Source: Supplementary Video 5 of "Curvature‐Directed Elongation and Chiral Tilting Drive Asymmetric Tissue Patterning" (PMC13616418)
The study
The authors grow cell layers on fibronectin-coated PDMS surfaces carrying half-cylinders (radius about 150 µm), either convex or concave, separated by flat strips about 300 µm wide. They ask how surface curvature and the cells' own left-right bias (chirality) affect how cells orient and move.

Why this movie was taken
It follows cells on a flat strip next to convex surfaces (called "Flat-convex"), to compare with cells on the curved surfaces themselves. The cells are untreated C2C12 mouse myoblasts; no drug is described for this movie. Single panel, phase contrast, no fluorescent marker. Images were taken every 12 min for 24 h, starting 3 h after seeding; the red clock gives hours after seeding. Scale bar 100 µm. For analysis, the paper sets the cylinder axis vertical in the image and calls it 0°, with horizontal as ±90° and clockwise deviation positive; this movie appears to be shown the same way.

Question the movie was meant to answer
How are cells on the flat strip oriented, does their orientation change over the day, and if so in which direction?

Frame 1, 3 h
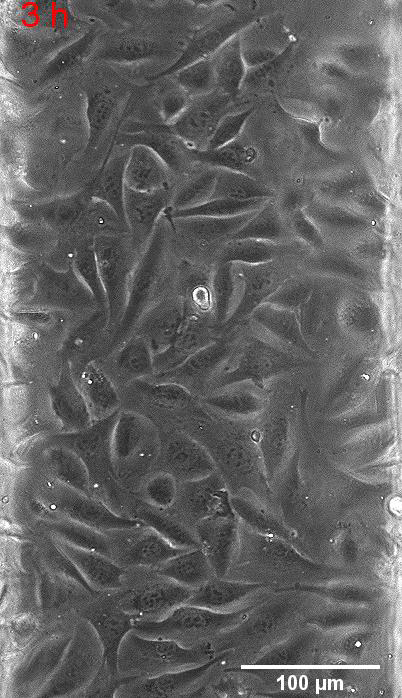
C2C12 myoblasts are motile, spindle-shaped muscle precursors that grip fibronectin through integrin adhesions and pull on it with actomyosin stress fibres. When crowded, such elongated cells usually align with their neighbours, as in a nematic liquid crystal, because bodies and protrusions that collide at an angle tend to slide parallel. Edges can bias that alignment, and in other work the chirality of the actin cytoskeleton tilts it consistently to one side. Here the flat strip, about 300 µm wide, meets a convex half-cylinder along each bright side border, so the test is whether the layer acquires a common axis, and whether that axis turns clockwise or anticlockwise from the cylinder axis.

At 3 h the myoblasts have attached, flattened and formed a nearly continuous layer, but they share no strip-wide direction. Polygonal, broadly spread cells sit among spindles, probably because some are still polarizing after seeding. Neighbours already agree locally: a few long cells left of centre lie steeply, close to the cylinder axis, whereas many toward the bottom lie across the strip or obliquely. Near the borders, several cells also point across rather than along the edge, so the boundary has not yet imposed alignment. One rounded, refractile cell could be dividing, dying or poorly attached; a single frame cannot distinguish these.

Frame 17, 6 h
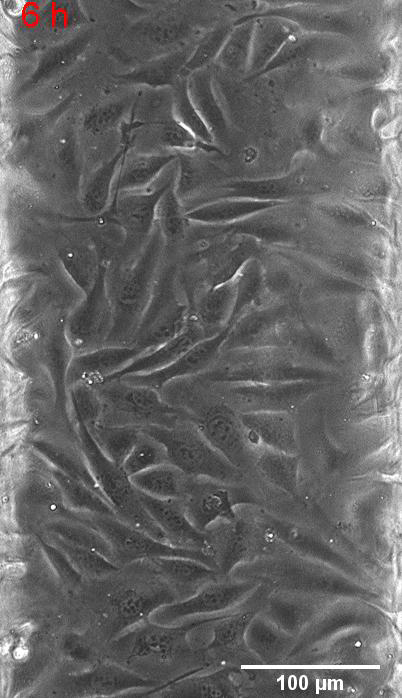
The myoblasts are still proliferating while they sort into locally aligned groups, and these groups do not yet share an axis. At least six cells round up or appear as doublets and then flatten back into the layer, each within about one to two hours. This is mitosis: the dividing cell loosens its adhesions and stiffens its cortex, then its daughters respread, so each division briefly removes an aligned neighbour. In the upper strip, one such cell has left slender, nearly parallel cells, probably its daughters. The refractile cell of the first frame stays round for about an hour and then flattens into the layer within 12 minutes, so it was alive, probably a late-spreading or recently divided cell.

Between divisions, many polygonal cells have become spindles, consistent with continued polarization and contact alignment. Cells right of centre lie across the strip, those at lower left run obliquely anticlockwise of the cylinder axis, and a mid-strip bundle tilts clockwise. Opposite tilts coexist, so no strip-wide chiral bias or rotation is evident yet, and the borders still do not impose alignment.

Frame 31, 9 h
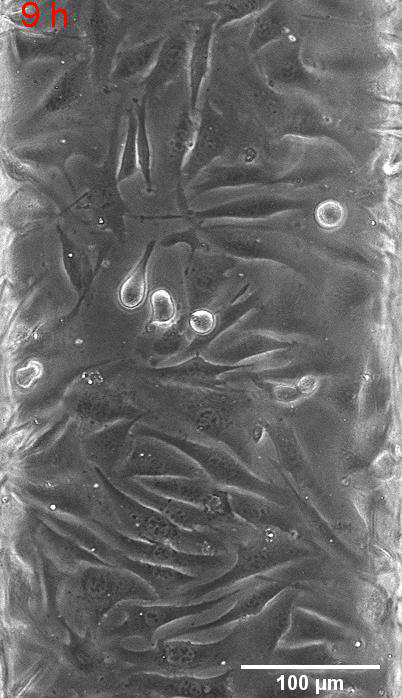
The myoblasts are strengthening local alignment while a burst of cell rounding keeps breaking it up, so the strip still has no common axis. In the lower half, longer, closely packed spindles form a coherent band tilted anticlockwise of the cylinder axis, whereas cells below it run nearly across the strip, tilted clockwise. Transverse cells persist right of centre.

In the upper strip, one cell rounds, divides into a doublet and respreads as two slender daughters near the cylinder axis within about an hour and a half. The clockwise mid-strip bundle has largely dispersed as several of its cells retract and round, some still trailing a tail; they are probably entering or leaving mitosis, though detachment is possible for some.

Near the left border, a steep spindle swings clockwise to roughly 45°, probably as division and movement of its neighbours free space. Its turn opposes the anticlockwise band, so it does not show strip-wide chirality.

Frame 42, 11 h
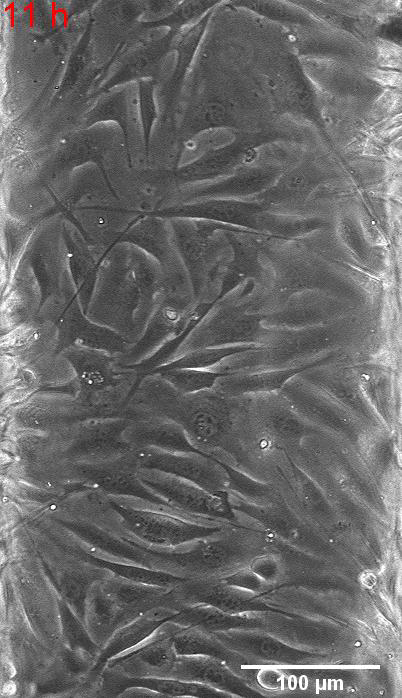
The myoblasts complete the rounding burst, and much of the local order survives it. Several rounded cells split into doublets and flatten within roughly an hour, confirming mitosis for these. One mid-strip cell stays round for over an hour, blebs, rounds smoothly again and then flattens into a broad cell without a clear doublet; it survived, and may have failed to complete division.

In the anticlockwise band, one cell rounds while keeping a thin tail, divides along that tail, and its daughters elongate in the band's direction. Mid-strip, daughters stretch out clockwise of the cylinder axis, rebuilding the bundle that had dispersed. Retained adhesions and retraction fibres, which orient the spindle and guide respreading in other cells (PMC7614879), probably carry this directional memory, helped by neighbours.

The anticlockwise domain now extends toward the lower right, taking in some bottom cells, and several of its central spindles lie closer to horizontal, a slight further anticlockwise turn. Clockwise cells persist mid-strip and at lower left, and the upper daughters stay near the cylinder axis, so any rotation remains local.

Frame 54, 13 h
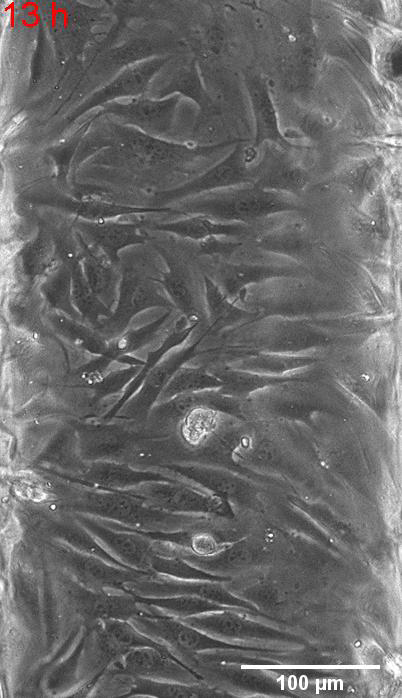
The myoblasts are enlarging the anticlockwise domain by recruiting neighbours, so it now fills most of the lower strip. Near the bottom, oblique clockwise cells have given way to slender, closely packed spindles lying nearly transverse with a slight anticlockwise tilt. Steric contact with the aligned cells above probably redirects them; shared chirality could contribute, but domain growth alone cannot show it.

Within the domain, one spindle rounds to an ellipsoid along the local axis, blebs and gives unequal products: one part flattens along that axis within about half an hour, whereas the other stays a small sphere for over an hour and only now sends out tapered extensions, probably a slowly respreading daughter. Mid-strip, a broad cell with a large nucleus rounds late and now looks lumpy; it could be dividing or dying.

In the upper half, a cell divides and its daughters flatten within about 40 minutes. Above it, the steep daughters have lost their cylinder-axis alignment, and oblique or transverse cells now occupy that region. The clockwise mid-strip bundle persists, so the strip still has no single chiral tilt.

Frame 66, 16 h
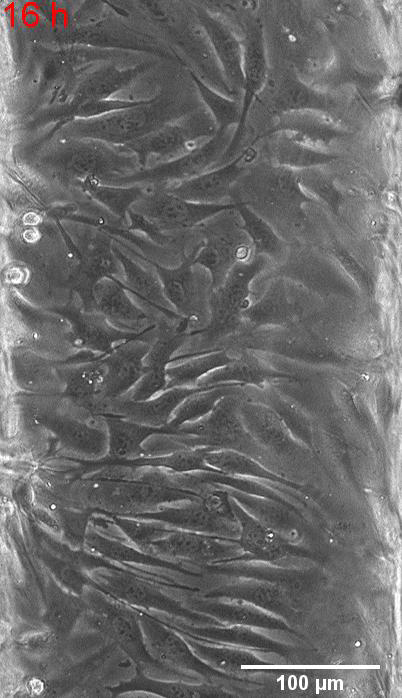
The myoblasts begin to leave the transverse axis, and the change is clockwise. Right of centre and toward the right border, cells that lay across the strip at 13 h now slant about 55-60° anticlockwise of the cylinder axis; starting from transverse, that means a clockwise turn of some 25-30°. The left part of the mid-strip bundle also loosens and rebuilds closer to transverse, again a clockwise change, while the lower domain stays nearly transverse. The strip's mean axis shifts clockwise by about 10°. The same sense in separate regions fits a chiral bias, but contact with cells already oblique along the right border could also drive it.

The upper strip has not joined: its transverse row breaks up, and long spindles now curve from the cylinder axis into a clockwise slant.

Divisions continue at the left border, where a rounded cell becomes a doublet. Another round cell moves inward from that border and flattens only after about an hour and a half, beside a steep cell that cuts across the aligned domain. The lumpy mid-strip cell proves mitotic but unequal: it forms a doublet, one product flattens within an hour, and the other stays round for about another hour before flattening.

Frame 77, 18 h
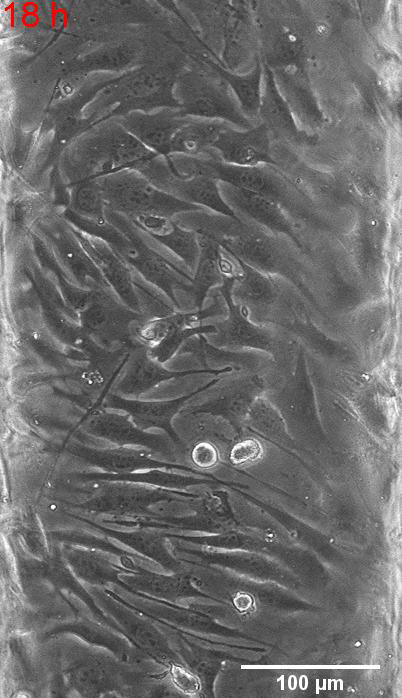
The myoblasts are extending the anticlockwise tilt beyond the lower domain and right side, giving the strip its first broadly shared direction. In the left half of the middle region, polygonal cells and mixed spindles become packed spindles roughly 45° anticlockwise of the cylinder axis. Above them, clockwise-slanting cells pass through transverse into an oblique anticlockwise lie, itself a clockwise turn, while the lower domain holds its near-transverse tilt. The strip's mean axis shifts clockwise by about another 10°, to roughly 63° anticlockwise of the cylinder axis. So the final tilt is anticlockwise but the route to it is clockwise, which fits a chiral bias, although contact spreading from one domain could produce the same pattern.

Division helps local realignment: rounded cells and a doublet near the left border respread within about an hour as spindles along the new diagonal. The mid-strip clockwise bundle thins, and two refractile cells appear there, probably mitotic. In the lower domain, another cell blebs, then shrinks to a small bright sphere without respreading, which suggests apoptosis. A few mid-strip cells still tilt clockwise, so alignment remains incomplete.

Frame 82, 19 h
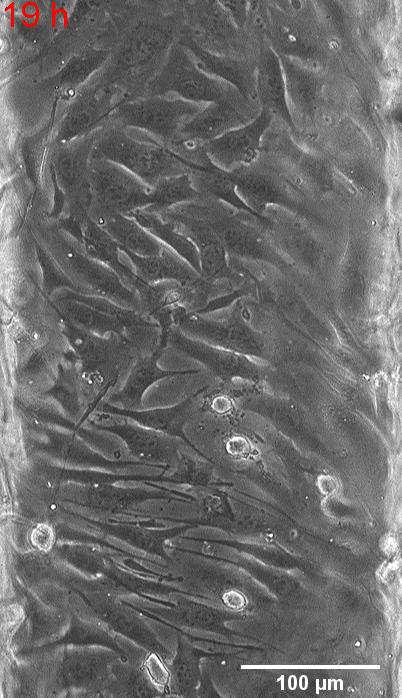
The myoblasts are carrying the anticlockwise tilt across the middle of the strip while dividing and dying cells open gaps in it. Right of the old clockwise bundle, a branched cell gives way to two long bodies lying oblique to transverse, anticlockwise of the cylinder axis, and fainter cells toward the right border share that slant. A few clockwise spindles remain mid-strip and the upper strip is still mixed, so a shared chiral bias and contact spreading remain equally plausible.

Of the two refractile cells I called probably mitotic, only one was: it splits, and its daughters flatten unequally fast, within about an hour. The other blebs and shrinks, as does a newly rounded neighbour above it; both are ringed by dark fragments, suggesting apoptosis. Near the right border, another cell rounds and divides within about 24 minutes, and one daughter is already respreading. The small sphere in the lower domain still has not respread, consistent with death.

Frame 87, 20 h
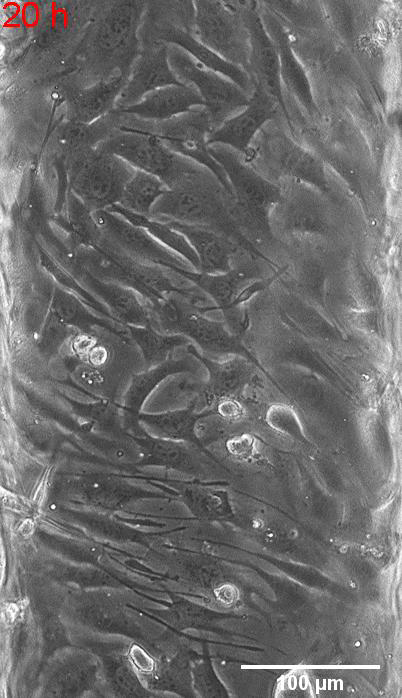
The myoblasts are drawing more of the upper strip into the anticlockwise tilt, while the lower domain stays nearly transverse. In the upper and middle strip, slender cells now slope anticlockwise of the cylinder axis, and the central branched cell has gone. A thin clockwise spindle left of centre retracts early, removing an opposing cue. A curved clockwise cell below it and several upper cells still resist, so neighbour contact and chirality remain inseparable.

Division still supplies cells to be aligned. The round cell at the left border splits, and one daughter respreads first, steeply and slightly clockwise, while its sister stays round. Nearby, a flat cell contracts, rounds and becomes a doublet within about half an hour, most likely mitosis. Near the right border, the earlier daughters have flattened, and another cell swells into a teardrop, probably entering mitosis, with its tail along the local anticlockwise slant. The two suspected apoptotic cells still have not respread, which strengthens that reading.

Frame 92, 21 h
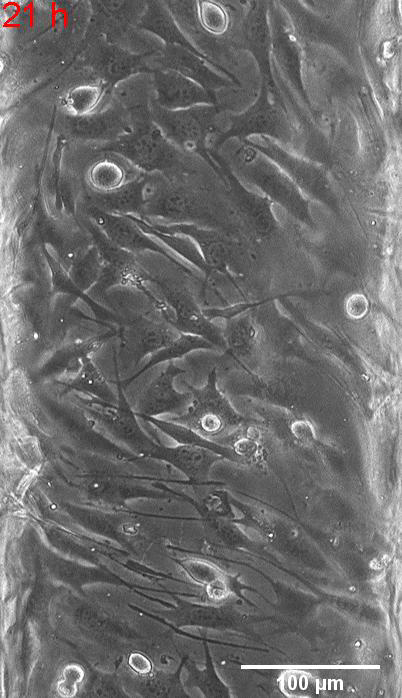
The myoblasts hold the anticlockwise tilt while a new burst of rounding loosens it. The flat cell that rounded near the left border is confirmed mitotic: its doublet flattens within about 24 minutes, but cells now in its place spread irregularly or slant clockwise, so division does not always restore the local axis. The teardrop cell near the right border also divides, and one descendant is still partly round, with a tail along the anticlockwise slant.

In the last 12 to 24 minutes, cells round up in the upper strip and at the right border, probably entering mitosis; one at lower left is already a doublet. Another swells beside the persistent round cell in the lower domain.

Mid-strip, the curved clockwise group reshapes and a slender spindle emerges anticlockwise, while its upper neighbour still slants clockwise. Two parallel cells at upper right now slope anticlockwise too. The lower domain barely turns, so this is local recruitment rather than strip-wide rotation. The suspected apoptotic cells still do not respread.

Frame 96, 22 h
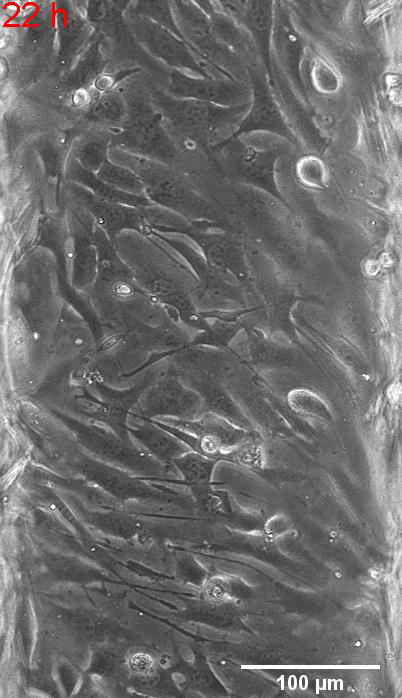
The myoblasts are mostly keeping their anticlockwise tilt through this division burst. In the lower domain, a spindle rounds while keeping a tail, divides along the local slant and begins respreading within about 36 minutes, probably guided by retained adhesions. At upper left, a round cell splits and its daughters flatten within about 24 minutes among anticlockwise-slanting neighbours. The cell beside the persistent round one also leaves its rounded state, though no clear doublet is caught. Three more swell on the right side, probably entering mitosis.

The tilt varies across the strip: cells are nearly transverse in the lower left and steeper toward the right border, while a clockwise spindle persists mid-strip. The strip's mean axis stays about 56° anticlockwise of the cylinder axis, so the clockwise shift of the 13-20 h period has stopped; chirality and contact spreading remain inseparable.

Of the suspected apoptotic pair, one collapses into granular remains and the other stays round, supporting death. A smooth round cell near the bottom turns granular, possibly dying too, and the divided right-border cell has not respread.

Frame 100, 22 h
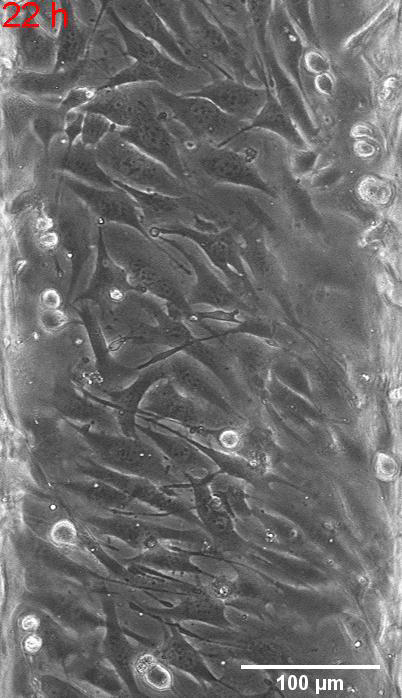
The myoblasts pass through a synchronous-looking wave of mitosis, yet the anticlockwise tilt survives it. All three swollen cells on the right divide, confirming that reading. The lowest splits along the local anticlockwise slant, and its daughters flatten into that slant within about 24 minutes. The middle pair flattens more slowly, and the uppermost is still a doublet.

Several more cells near both borders round and split within about 12 to 24 minutes, mostly with daughters stacked close to the cylinder axis. That may reflect edge geometry or steeper parent cells, but it has not yet turned neighbouring spindles.

Most upper-strip cells now lie anticlockwise, except near its left corner, where cells stay close to transverse; the lower domain also stays nearly transverse. The thin clockwise spindle mid-strip persists, so alignment is broad but incomplete, and the mean axis does not turn during this hour. One suspected apoptotic cell remains round beside its neighbour's granular remains, and the granular cell near the bottom has not respread, supporting death.

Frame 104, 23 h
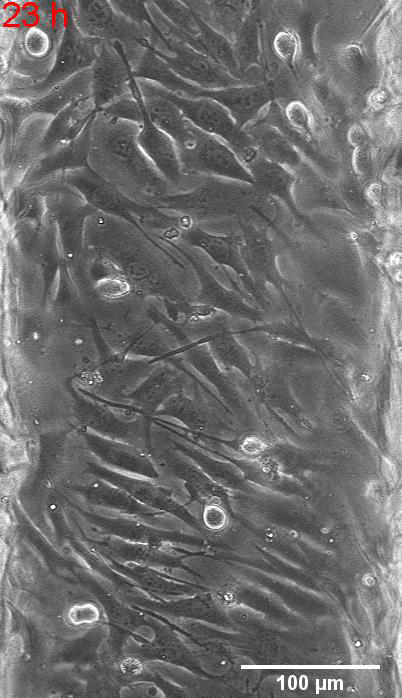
The myoblasts keep packing into the anticlockwise tilt, and most newly divided cells rejoin it quickly. Beside the left border of the lower domain, a round cell divides along the local slant within 12 minutes. Its daughters elongate within another 12 and then flatten against a spindle curving in from the border, so division axis and neighbour contact both probably guide them. A steep cell near the bottom, which opposed the domain, also disappears from view.

Border daughters at upper left instead respread close to the cylinder axis, so edge cells can differ from the interior.

The wave of mitosis continues: one flat lower-left cell rounds and is furrowing within about 24 minutes, its daughters separating nearly transversely. The branched cell in the lower domain contracts into a sphere, and two upper-right cells round while keeping tails.

The clockwise mid-strip spindle persists. The remaining suspected apoptotic cell becomes irregular and shifts sideways; disintegration and late respreading are both possible, so its death is less certain.

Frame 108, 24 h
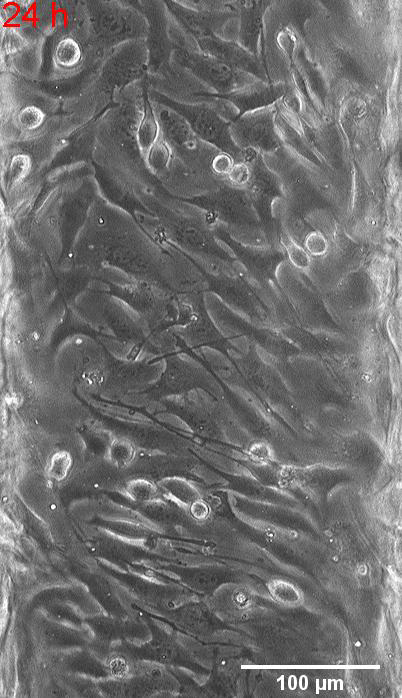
The myoblasts hold their anticlockwise tilt in most of the interior through another dense round of mitosis, helped by dividing cells that often keep a tether along the local axis. In the upper strip, a club-shaped spindle rounds on its long tail, splits within about 24 minutes, and its daughters stretch out along that tail, steeply anticlockwise. The branched lower-domain cell and both upper-right cells also divide, confirming mitosis, and the upper-right daughters become steep anticlockwise spindles.

Division axis alone does not set orientation. The furrowing lower-left cell separates nearly transversely, yet its daughters flatten on an oblique anticlockwise slant within about 24 minutes. A cell near the right border even splits clockwise of transverse, but one daughter already tapers anticlockwise. Neighbour contact probably redirects them.

Beside the left border of the upper half, by contrast, the anticlockwise order dissolves and neighbours there no longer share an axis. More cells round at the left border and lower right. The clockwise mid-strip spindle shortens but persists, and the strip's mean axis is unchanged. The suspected apoptotic cell beside the granular remains stays unspread, so death again looks likelier.

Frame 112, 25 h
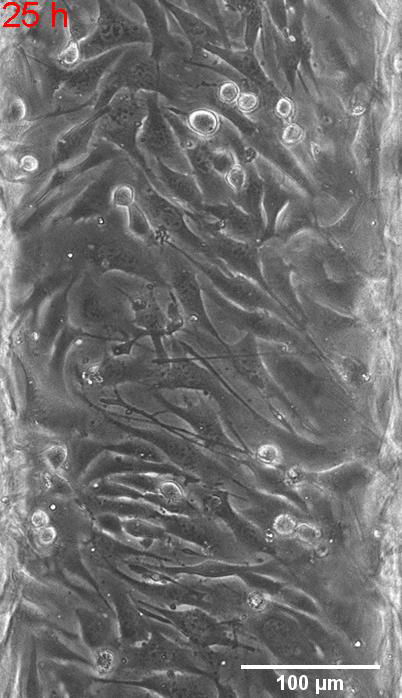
The myoblasts keep the anticlockwise tilt across most of the interior, but a clockwise-slanting group is consolidating at upper left. Several long cells now run parallel from the left border up toward mid-strip, about 55° clockwise of the cylinder axis, where alignment had dissolved an hour earlier, and they meet the anticlockwise cells in a chevron. This may be a comet-like alignment defect.

Mitosis still follows the local axis. Left of centre, a cell rounds on its tail, divides along it within about 24 minutes, and the daughter nearer the tail respreads first. A near-transverse upper-right spindle splits across the strip, then its doublet swings anticlockwise within about 12 minutes; neighbour contact could be pushing it. However, cells now at the earlier right-border division site lie steeply, one slightly clockwise, so that pair did not clearly join the tilt.

The thin mid-strip spindle lengthens and turns clockwise to nearly transverse, opposite to a uniform anticlockwise rotation. The lower domain's order survives more divisions. The suspected apoptotic cell remains unspread.

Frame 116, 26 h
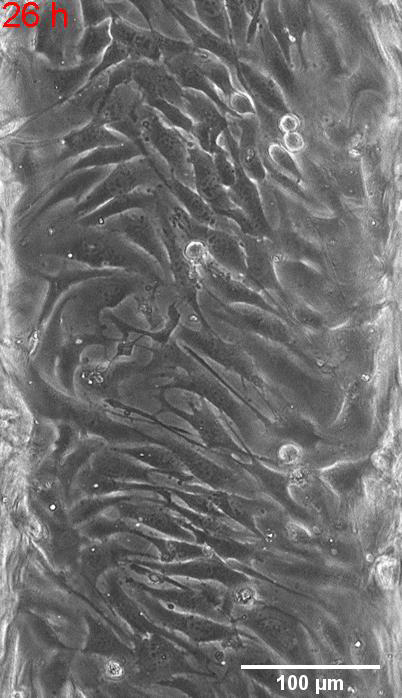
The myoblasts return most of this division burst to the layer and lose a long-lived opposing cue: the thin mid-strip spindle, which had swung clockwise to nearly transverse, retracts within about 24 minutes. Anticlockwise cells remain there, but the clockwise-slanting rows at upper left still form a chevron with them. Cells below these rows curve along the left border into the lower domain, so neighbour alignment probably bends the axis smoothly without erasing the mismatch.

At upper right, a large round cell splits nearly transversely within 12 minutes, and its daughters flatten within another 12 among steep anticlockwise neighbours, again suggesting that contact overrides division axis. Two older doublets differ: one respreads unequally, while the other stays round throughout.

Mid-strip, a flat spindle turns into a violently blebbing body, then a sphere trailing fragments, probably apoptosis. The earlier suspected apoptotic cell still does not respread. The strip shows no coherent turn.

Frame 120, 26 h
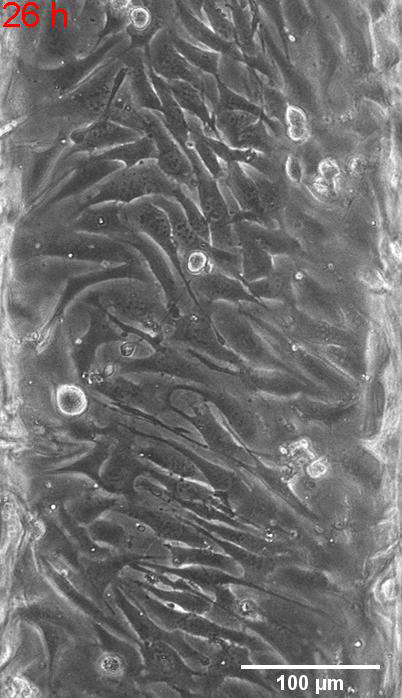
The myoblasts stay tilted anticlockwise through most of the lower strip and interior while division continues at the edges. Beside the left border, the long cell that curved into the lower domain contracts to an ellipsoid along its former axis and then to a sphere, probably entering mitosis, so a bridging alignment cue is lost for now. Near the right border, a branched cell rounds and splits along the local slant within about 36 minutes, but one product at once becomes lobed and blebbing among older granular remains, so this division may be failing. At upper right, a cell divides steeply and one daughter tapers near the cylinder axis; a neighbouring spindle rounds beside the other daughter, and a lobed, blebbing body then appears where these two lay, probably damaged or dying.

The older suspected apoptotic cell shrinks to a small condensed remnant, now strongly supporting death; the newer mid-strip one still does not respread.

At upper left, long spindles now arch from the clockwise rows into the anticlockwise interior, consistent with elastic-like bending around the defect. The strip's mean axis has stayed about 56° anticlockwise since 20 h, so its earlier clockwise shift from transverse has not resumed. A chiral bias fits that shift, but one strip cannot separate it from chance domain growth.

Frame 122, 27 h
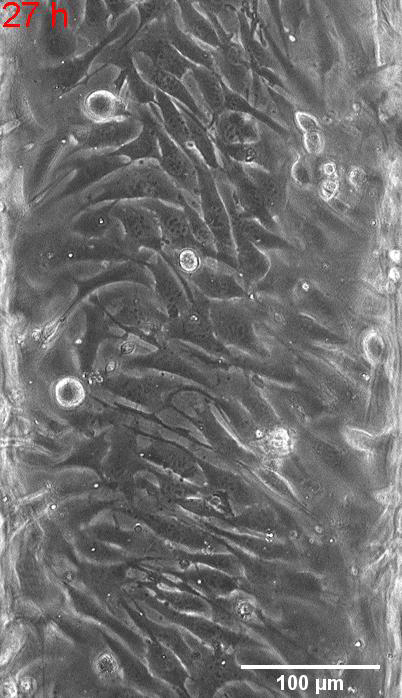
The myoblasts end the day with broad anticlockwise order, still closest to transverse in the lower strip and steeper toward the upper right, while the clockwise upper-left rows preserve the chevron. The layer began mixed with a weak transverse lean and ended with a mean axis about 56° anticlockwise of the cylinder axis. It got there by a clockwise shift away from transverse, mostly between 13 and 20 h; a chiral bias fits this but remains unproven here.

Rounding continues without disturbing that order. At the right border, a body along the edge gives way within about 12 minutes to a swollen cell with a tail near the cylinder axis, probably entering mitosis, so border orientation can differ from the interior. Another large round cell appears among the upper-left rows. The left-border sphere has not divided, consistent with a cell still before anaphase. At upper right, a doublet lengthens anticlockwise as one daughter tapers.

Right of centre, the lobed product and the round sister of the recent division collapse into one granular mass, so that division probably ended in death. The suspected apoptotic mid-strip cell stays round, and the lobed upper-right body remains fragmented, making damage likelier than respreading.

